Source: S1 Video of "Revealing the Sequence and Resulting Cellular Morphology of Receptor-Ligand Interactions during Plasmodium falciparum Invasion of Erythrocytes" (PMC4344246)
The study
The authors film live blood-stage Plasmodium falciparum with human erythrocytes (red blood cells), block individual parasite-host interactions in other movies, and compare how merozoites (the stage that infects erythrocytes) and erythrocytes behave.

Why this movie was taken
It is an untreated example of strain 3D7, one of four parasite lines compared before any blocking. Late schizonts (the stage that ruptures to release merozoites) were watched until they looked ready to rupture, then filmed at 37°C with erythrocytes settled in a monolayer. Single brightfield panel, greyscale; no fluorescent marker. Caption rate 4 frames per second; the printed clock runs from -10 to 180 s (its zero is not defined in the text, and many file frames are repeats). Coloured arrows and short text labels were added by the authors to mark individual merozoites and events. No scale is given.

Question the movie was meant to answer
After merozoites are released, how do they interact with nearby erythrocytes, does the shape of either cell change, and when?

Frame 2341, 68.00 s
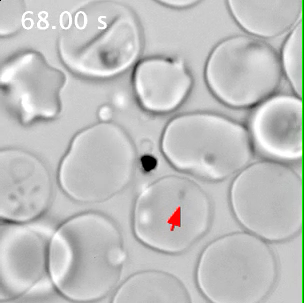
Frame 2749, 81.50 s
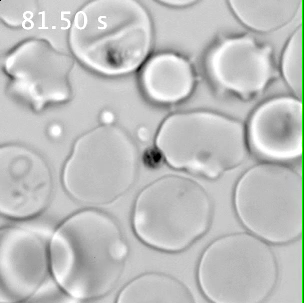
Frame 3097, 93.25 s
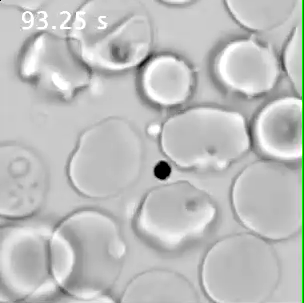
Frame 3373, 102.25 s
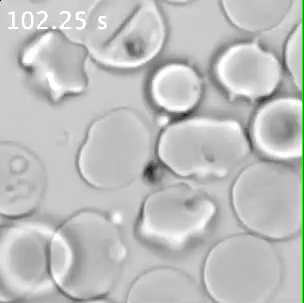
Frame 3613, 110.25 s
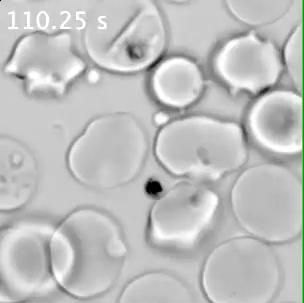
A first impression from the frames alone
Crenation starts beside the internalised parasite, spreads slowly, and its first fold is long-lived. Seen: the margin next to the dark spot buckles from about 66 s while the rest of the outline is smooth ('EC' 70.5 s). Corners appear elsewhere over the next tens of seconds, and the deep buckle flattens only at about 154-176 s. The distant host likewise keeps its last projections on one side, near the magenta-arrowed 'Ring' site. Inference: the trigger seems to act first, and perhaps longest, near entry, as expected if inserted material spreads from that point. A uniform ionic or volume signal would predict spikes all round. Known membrane lipids diffuse quickly, so a fold lasting about 100 s may need local skeletal change at the sealed entry site rather than lipid alone.

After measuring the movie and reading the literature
First red-cell wrinkle is only sometimes beside parasite
In 4 of 10 newly invaded red blood cells the first lasting wrinkle or bleb was seen beside the parasite, but a contour measurement in seven cells found no general tendency for the spiky-shape change to start there.

The needed test came out against the general claim. If the spiky-shape change starts where the merozoite entered, the first outline change should lie close to the parasite. In seven measurable untreated hosts from three movies the mean angle was 96-106 degrees, where chance gives 90; at most 1 of 7 lay within 45 degrees. Removing margins that touch other cells gave 68-105 degrees and at most 3 of 7, p 0.13 or higher. The test is small and threshold-sensitive, so it fails to support the claim more than it disproves it.

The starting event is nevertheless real. In the oval host the margin beside the internal parasite indents at 65.5-66 s and is a deep fold by 68-70 s while the opposite margin is rounded. The host below is separated by a visible gap until about 94-100 s, so it did not push the fold in. The long duration is not established: from 104 s that host touches the margin, and later the residual body sits there, leaving 35-40 s free of contact. This host could not join the contour test, because the contour failed on its fold.

Its neighbours disagree. The red host starts 80-160 degrees from its parasite, where the authors also put their EC arrow. The upper-right host has an early bright patch near its parasite beside a touching cell, but corners on several sides. The small host is several-sided.

By eye, unblinded, 4 of 10 untreated hosts have a first or only deformation beside the parasite: the oval and green hosts here and two in S4. The S4 left bleb is lasting and local at movie end, but its measured onset depends on excluding a touching margin and on threshold; the S4 large host starts at 0-60 degrees. S2 is mixed; S3, S10 and S14 cannot decide.

My reading is a whole-cell change with a variable first site, with a separate local bleb in some hosts as a possibility. Cause is untested: lipid, skeleton and sealing look alike in brightfield, and a lasting fold does not exclude lipid.

The source paper reports frequency, delay and a rhoptry-lipid hypothesis, but no fold position in the text read or in Figs 1-3, 5, 6, S1 Fig and both tables; Fig 4 was not opened. The nearest paper opened, PMC8206130, reports localized protrusions at attachment sites in inhibitor-treated invasions. What remains new is a handful of local folds without inhibitors.

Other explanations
1. Local bleb or fold at the entry site as a separate event in some hosts, beside a global crenation (about 20%). For: the 4 of 10. Against: no excess in the pooled test; unblinded choice; no count of similar blebs away from entry sites.
2. Strict outward spread from the entry site, as first written (about 5%). For: oval. Against: red host, several-sided onsets, pooled test.
3. Neighbour pressure or adhesion sets the first site (about 10%; other causes 5%). Against for the oval onset: visible gap at 66-94 s. For the later fold: contact from 104 s. S4 large, S4 left, S2 green and upper-right hosts also touch neighbours.
4. Arrow, splice or focus artefact for the oval fold (under 2%): the fold progresses over many clock times before the yellow arrow returns.

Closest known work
PMC8206130 (opened), nearest: light-sheet imaging of P. falciparum; times first undulations to full spicules and, with R1 peptide or cytochalasin D, reports tethers or protrusions at the attachment site coinciding with echinocytosis, read as localized bilayer disruption. Same: local membrane change, lipid explanation. Differs: those are inhibitor-treated, and the passages read give no position of first folds after normal entry. Left as new: only isolated blebs or folds by eye in 4 of 10 untreated hosts.
PMC4344246 (source, opened): same lipid idea, no location.
PMC6750612 (opened): without RAMA, no invasion and no echinocytosis; no location in passages read.
PMC7723409 (opened): sealing and echinocytosis; no location in passages read.
PMC4735681 and PMC6033891 (opened): nothing relevant found. Older non-open papers were not readable.

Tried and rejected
Near-first rule: not supported by the 7-host test at any of three thresholds, raw or with exclusions. Long-window contours: lost the oval host. Short windows: failed on the oval fold and left control, jumped in S2 green. Change maps: control failed at touching margins. Pressure as the oval trigger: rejected by the gap. Distant host's last projections as a second example: several sides at 110-130 s, late ones beside a touching cell. S14 too slow. S2 blue host folds about 90 deg from its dark spot; S10 free host starts at several corners by eye. Not run: blinded scoring, a count of blebs away from entry sites; not possible here: lipid or spectrin labelling and photobleaching. Literature searches found no direct report.

